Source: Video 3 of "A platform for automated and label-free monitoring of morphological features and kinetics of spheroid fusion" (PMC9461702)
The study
The authors place pairs of small spheroids (doublets, about 100 cells seeded per spheroid) of human periosteum-derived cells in agarose microwells, film them by bright-field microscopy (×4) and measure their shape automatically. Spheroids were first cultured for 1, 7, 14 or 21 days in chondrogenic medium containing a Rho-kinase inhibitor.

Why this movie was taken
It compares one doublet from each of two donor cell pools at the same maturation level (day 7). Centre: Y pool on top (green), V pool below (blue). The colours are software segmentation masks, not fluorescence. Side plots, in matching colours, show doublet area, length, roundness, normalized contact length (dashed: averaged spheroid width), averaged intersphere angle and a rotation histogram. Contact length and angle are tracked only until roundness reaches 0.8. Images every 5 min for about 29 h, starting about 1 h after set-up. Scale bar 100 µm.

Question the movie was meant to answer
How do the shape and contact of two touching spheroids change over time, and how do the two pools compare?

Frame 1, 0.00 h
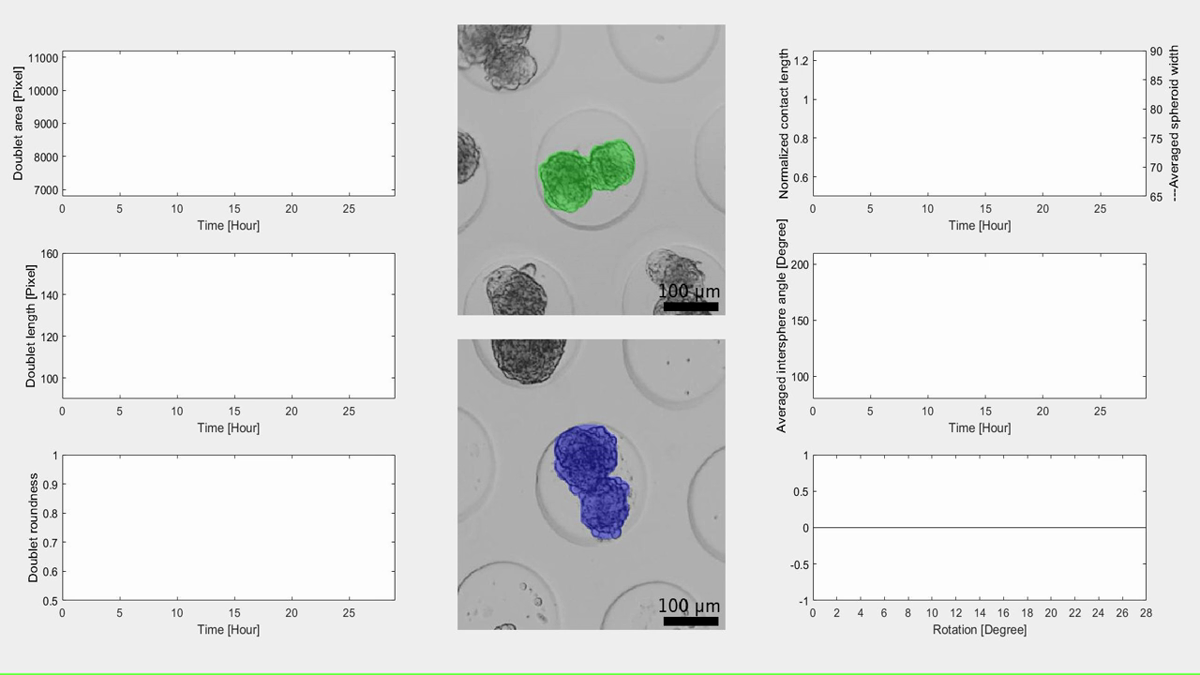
Each doublet is two microtissues of human periosteum-derived progenitor cells, held in a non-adhesive agarose well so that the cells can grip only one another and their own matrix. In other spheroid systems, fusion resembles the slow coalescence of viscous drops. Cadherin adhesion and actomyosin tension at the tissue surface favour a smaller exposed area, so cells rearrange, the neck widens and the pair rounds up. Internal friction, cell crowding and deposited matrix resist this. A week in chondrogenic medium has probably begun to add matrix, while Rho-kinase inhibition during that culture would have lowered myosin contractility, a main source of the driving tension. With maturation matched, the experiment asks whether donor pool alters how far and how fast the pair merges.

Both doublets are at an early stage, already touching about an hour after set-up but still two distinct bodies. In each, a sharp cleft flanks a neck narrower than either spheroid, so surface tension has done little remodelling yet. Individual cells bulge from the surfaces, most clearly on the smaller V spheroid, which suggests a loosely compacted outer layer. The partners are unequal in both pairs, roughly 80 to 110 µm across, so starting size could also affect the comparison. No kinetics are plotted yet.

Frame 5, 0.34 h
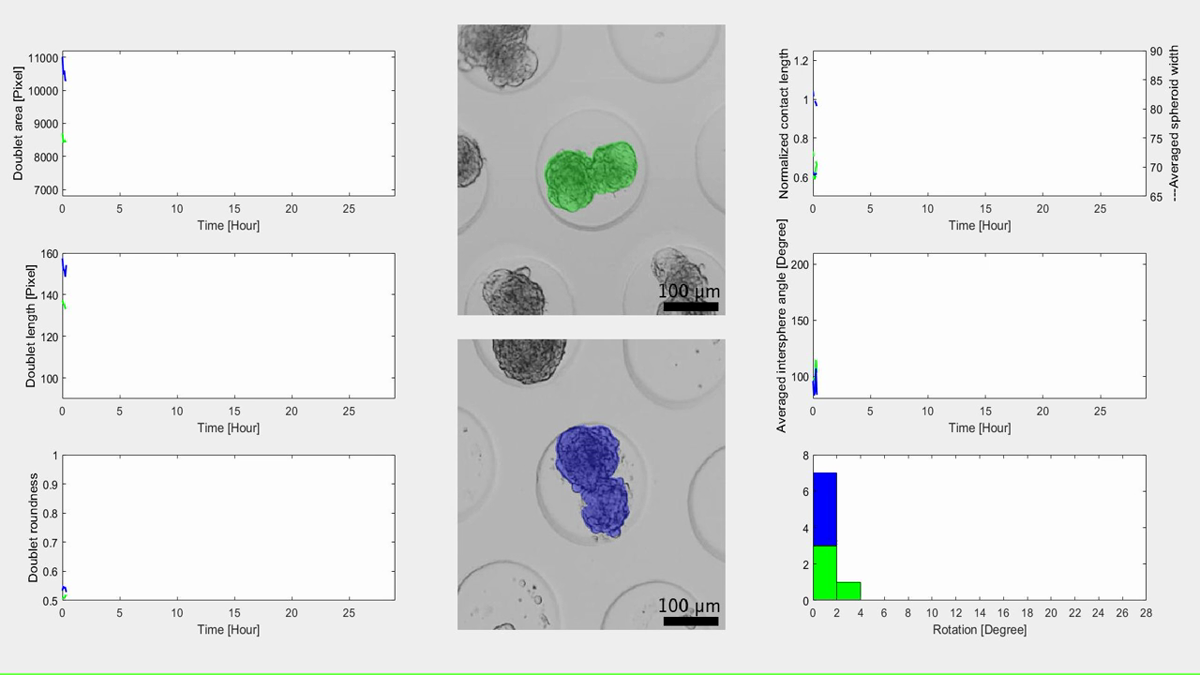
The tissues are beginning to draw together, but 20 minutes is too short for much coalescence. The Y doublet shortens slightly, by about 2%, and the cleft between its partners looks a little shallower. This is what a neck would do if adhesion were spreading at its rim and nearby cells were filling the notch, though it is still close to the frame-to-frame scatter. Both pairs remain clearly two-lobed, with roundness just above 0.5.

The V doublet's plotted area falls about 6%, but this is weak evidence for compaction: the mask has dropped loose cells at the far tip of the smaller spheroid and cut a bite from its flank. Those cells protrude and shift at the edge, so they are probably poorly anchored. V's intersphere angle rises and falls back without a trend, so its neck has not measurably widened.

Each pair turns only a few degrees at most between images, so the partners are already coupled and move as one body. It is too early to rank the pools.

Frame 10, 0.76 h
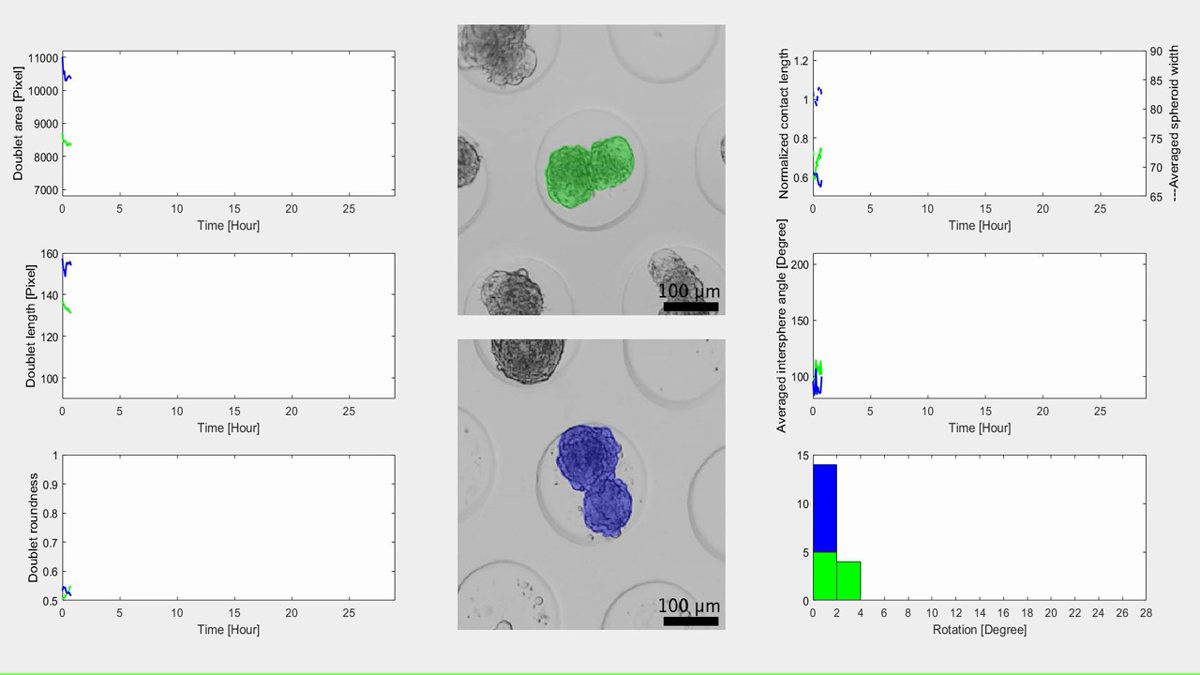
The Y doublet has started to coalesce. Its normalized contact length climbs from roughly 0.65 to just above 0.7, its length keeps falling to about 131 pixels, and its roundness rises to about 0.54. These changes agree with one another, so the slight shortening noted earlier now looks like a real trend. The partners are probably extending their adhesive contact at the neck rim while surface tension draws cells into the cleft. The intersphere angle still fluctuates near 105 to 110°, so the notch has opened little.

The V pair has not advanced. Its smaller spheroid now has a smoother, rounder outline, partly because the mask again includes the flank it had cut away, and the cleft stands out more sharply. Normalized contact slips toward 0.56 while averaged width rises, so much of the dip may reflect the wider denominator rather than detachment. Local rounding of each partner could also sharpen the cleft before the neck expands. Y leads so far, but V's larger size could contribute, as larger bodies relax more slowly in viscous coalescence.

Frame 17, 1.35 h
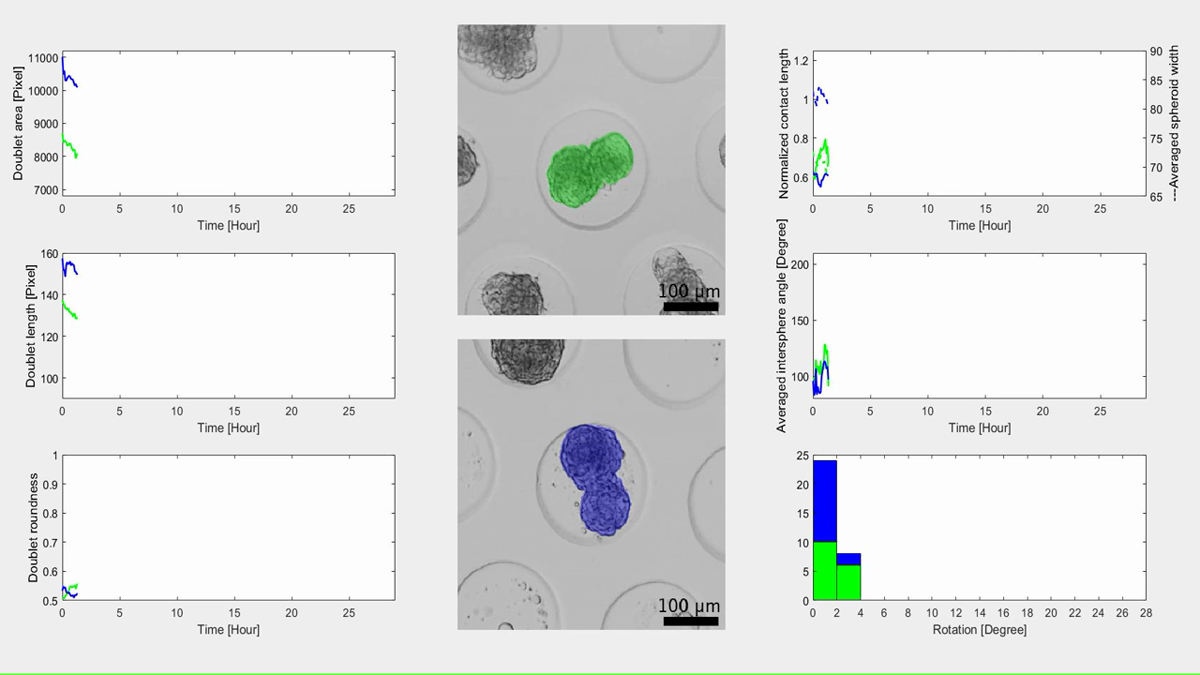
Both doublets are now drawing together. The V pair, which had stalled, shortens by about 3% to roughly 150 pixels, and its normalized contact recovers to about 0.6, so the earlier dip was not detachment. Part of that recovery again comes from the denominator, because averaged width falls. V's roundness stays near 0.52, so the partners have drawn closer with little overall rounding. The smaller spheroid also swings slightly around the neck, giving V its first 2–4° turns. The junction is probably still pliable enough for cell rearrangements to tilt one partner against the other.

Y keeps shortening, to about 128 pixels, and reaches a roundness near 0.55. Its contact and angle peak near 0.8 and 128°, then drop back, so the neck has not steadily opened. Loose cells beside its cleft could shift those local readings.

Projected area falls about 3% in Y and slightly over 2% in V. Tissue compaction could contribute, but two merging bodies also cover less area at constant volume.

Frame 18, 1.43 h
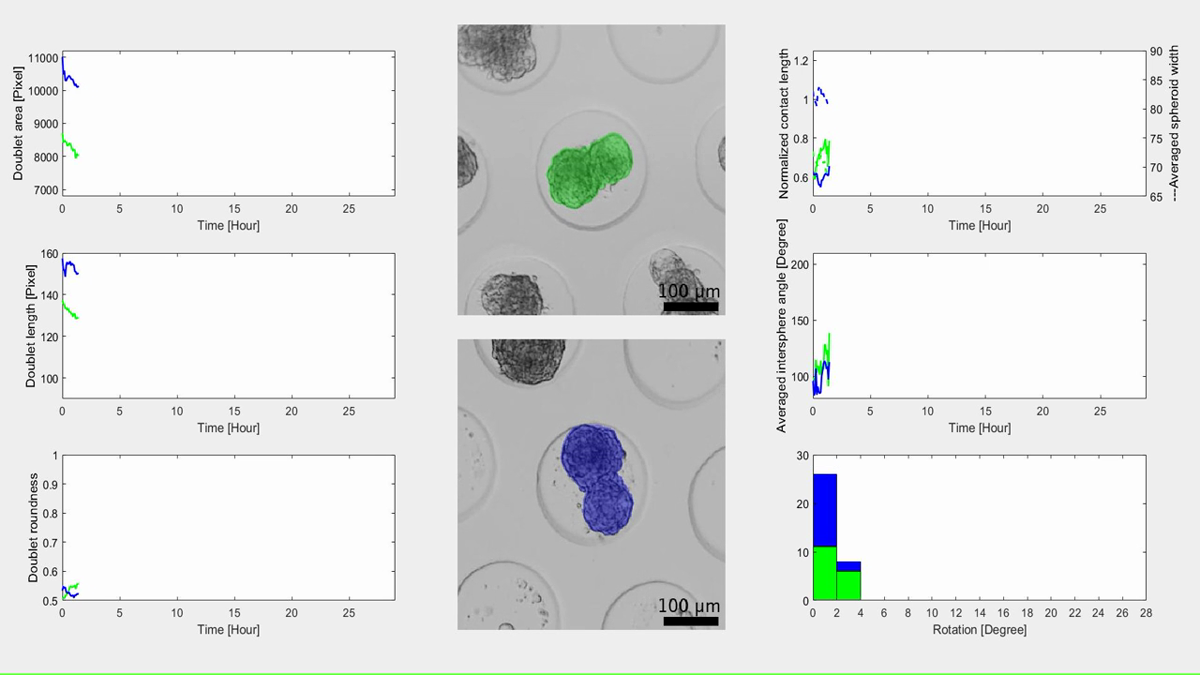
The doublets do not visibly reorganise over these five minutes. Both keep two distinct lobes, and their length, area and roundness barely move, as expected if coalescence depends on cells exchanging neighbours, which usually takes tens of minutes or longer.

The neck readings nonetheless jump. Y's intersphere angle leaps from about 92° to nearly 140° and its normalized contact returns to just under 0.8, while V's angle rises to about 112° and its contact to roughly 0.65. A tissue could hardly open its notch by more than 40° in one interval without shortening or rounding, so Y's leap probably reflects how a few cells at the cleft rim, or the mask edge there, are traced. The recovery does show that Y's preceding drop was not lasting separation. Both pairs add only small turns of less than 2°, so the partners remain coupled. Whole-doublet shortening is still the firmer evidence that fusion has begun.

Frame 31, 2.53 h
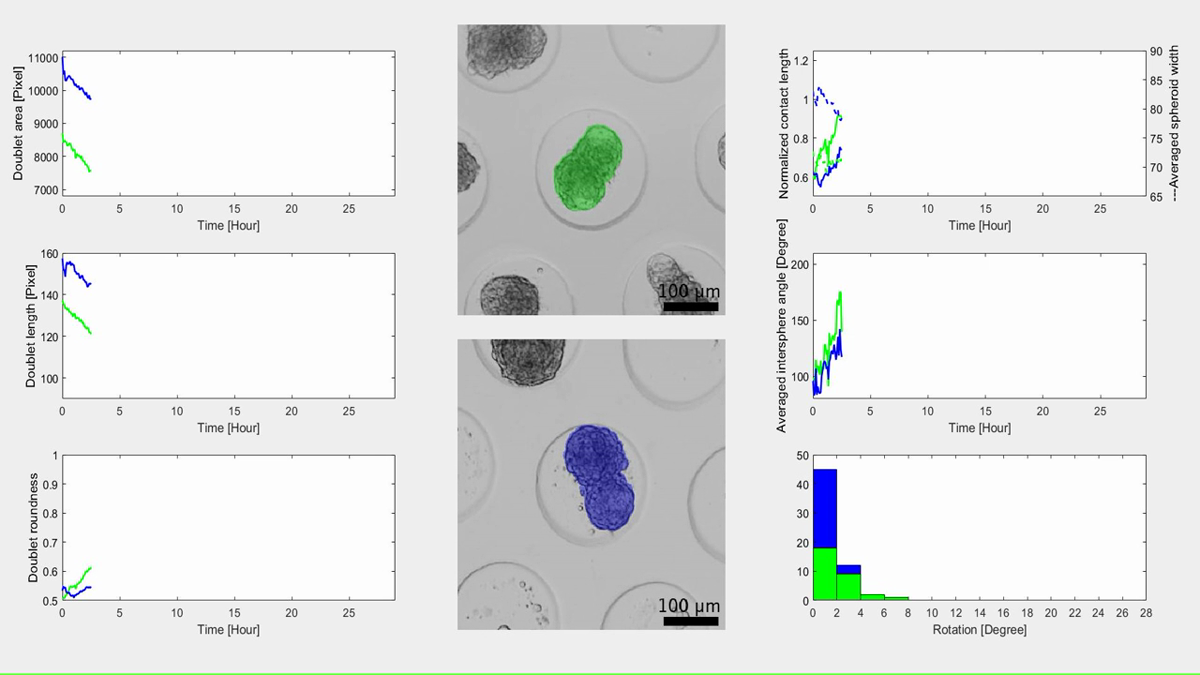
Both doublets are now in sustained coalescence, with Y ahead. Y shortens by another 5% or so, to about 121 pixels, and its roundness climbs to 0.61. Its normalized contact reaches about 0.9 while averaged width barely changes, so the neck itself is widening, probably as cells rearrange into the shrinking cleft. V follows more slowly: it shortens to about 145 pixels, and its roundness reaches only about 0.545. Its contact rises to roughly 0.74, more than its narrowing width alone explains, but a clear waist remains.

Y's angle holds near 130–140° for a while, so the earlier 92° dip looks like the outlier and the subsequent leap was partly genuine opening. Its later spike to about 175° falls back.

From about 2.2 h, Y pivots by roughly 20–25° as one body, giving its first steps above 4°. Uneven cell traction or remodelling could turn it, though fluid motion is possible. A changed viewing angle may contribute to the angle swing.

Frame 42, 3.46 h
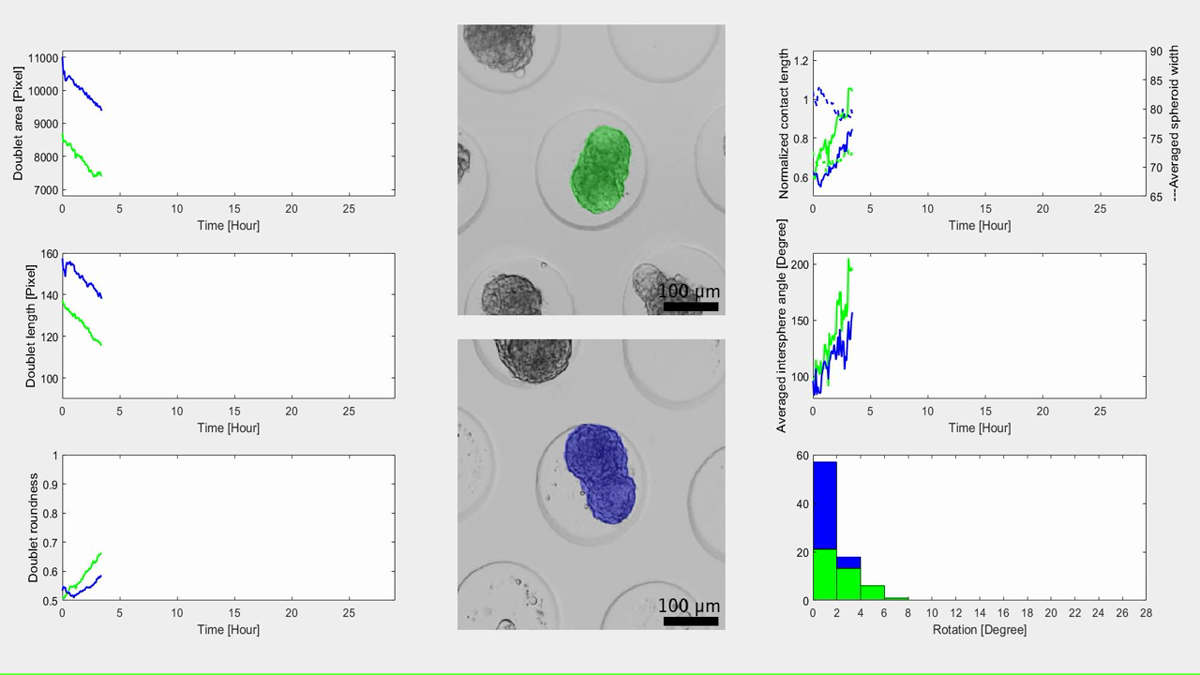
Both doublets keep coalescing, and V has picked up speed. It shortens by about 5% to 138 pixels, at least matching Y's fall to about 116, and its roundness reaches about 0.58, roughly where Y was more than an hour earlier, so its lag may partly reflect a delayed start. V's normalized contact reaches 0.84, but most of that gain is a single step near 3.0 h, when loose cells beside its neck are first counted as tissue. The steady shortening and rounding are better evidence that its neck is widening than that step or the angle's climb toward 155°.

Y reaches 0.66, and cells have filled one side of its waist to a nearly continuous outline, while a notch remains on the other. Its contact jumps from about 0.91 to 1.05, and its angle from about 155° to 205°, in five minutes near 3.0 h. A loose cell lodged in the remaining notch joins the outline at that moment, so the neck did not suddenly become as wide as the average lobe. That cell then seems to flatten into the notch, which would help to close it.

Y keeps swinging in the same net direction, by some 15–20°, while V's turns stay below 4°. Active cell traction is possible, but rounding does not require it. Y's area levels off near the end, too briefly to show that compaction has stopped.

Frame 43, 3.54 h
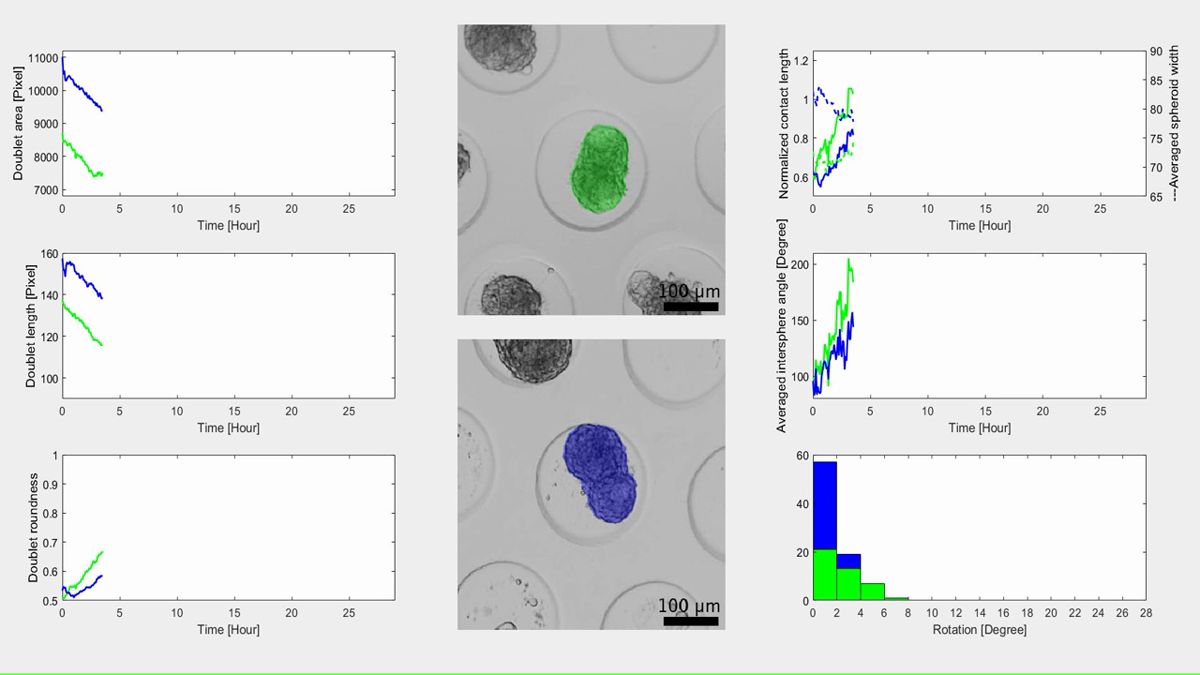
Neither doublet measurably advances its fusion in these five minutes. Length and roundness hardly move, as expected when coalescence relies on slow cell rearrangement. Y's contact stays slightly above 1 and its angle eases to about 185°, while V's angle falls back to about 145°. These small reversals are within the usual scatter and do not mean that either neck is narrowing.

The Y doublet does turn as a unit, by 4–6° according to the histogram, bringing its long axis closer to upright in the view. Both lobes move together, so they are now mechanically coupled across a broad neck. Its remaining notch looks sharper, partly because a small bump, perhaps a loosely attached cell, now sits at the edge of the lower lobe just beside it. V adds a 2–4° turn. Uneven cell traction could drive these turns, but passive drift in the non-adhesive well would look similar.

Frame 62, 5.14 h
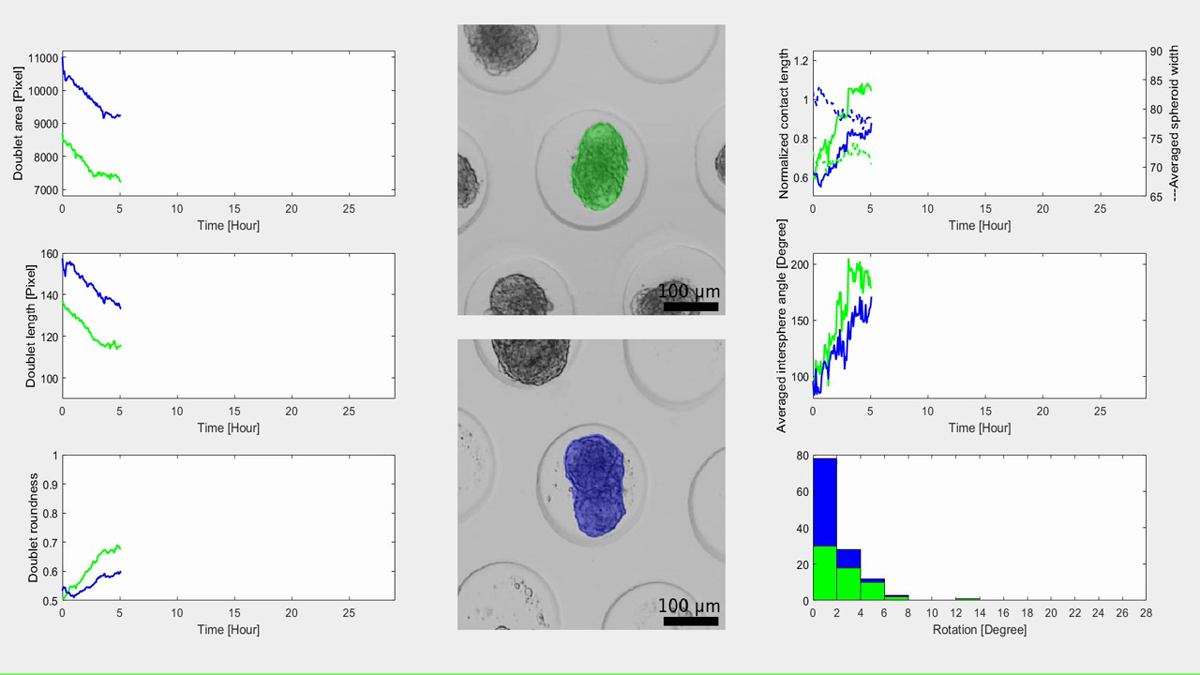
Both doublets keep merging, but Y's shortening has nearly stalled while V's continues in spurts. Cells have all but filled Y's notch, leaving an almost continuous oval. Its contact holds at about 1.05, its length stays near 115 pixels and its roundness edges up only to about 0.68. With the sharply curved cleft gone, capillary-like driving force is probably much weaker against internal friction and matrix, although a pause this short could be temporary.

V shortens to about 133 pixels, mostly after a lull until about 4.4 h. Its contact reaches about 0.87 and its angle about 170°, yet two lobes and a shallow waist persist and roundness is only 0.60. V's projected area levels off near 9,200 pixels, so its shortening now looks more like reshaping than compaction.

V also swings 20–25° toward upright, with its first turns above 4°, so pivoting is not peculiar to Y. Y tilts past upright and then back, which fits wobble or drift better than sustained directional rotation.

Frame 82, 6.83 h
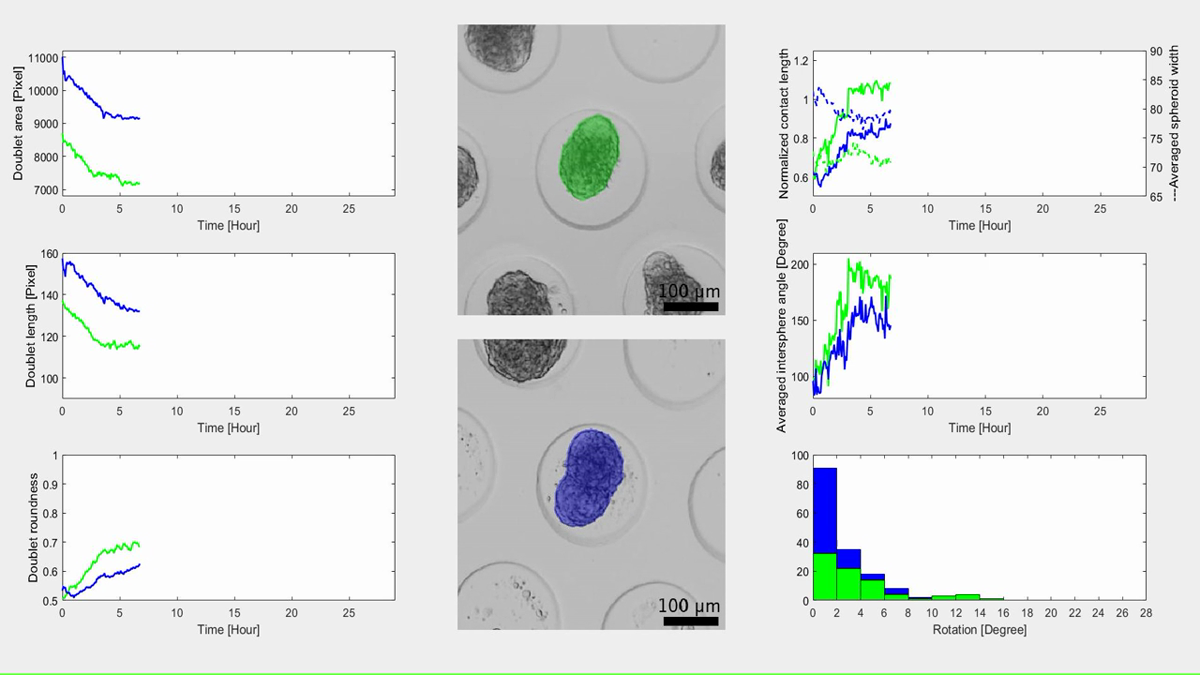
The Y doublet's stall now looks like a real slow phase. Its length has stayed near 115 pixels since about 3.5 h, while roundness creeps only to about 0.69 and area slips slightly. The cells have closed the notch but remain an elongated oval. Weak residual surface tension is probably close to balanced by internal friction, crowding and matrix.

V keeps remodelling, but slowly. It shortens by only a pixel or two, its roundness rises to about 0.62, and its contact holds near 0.87. Its angle slides back to roughly 145°, so the earlier 170° was not a lasting opening. A notch still indents one flank, and Y's lead in roundness narrows only slightly.

Turning speeds up as shape change slows. Y swings far clockwise by about 6 h, then back toward upright, with steps up to 14–16°; V tips past upright by roughly 25–30°. The nearly constant lengths suggest whole-body, mostly in-plane turning. Y's reversal argues against steady directional rotation, but cannot separate cell traction from passive wobble.

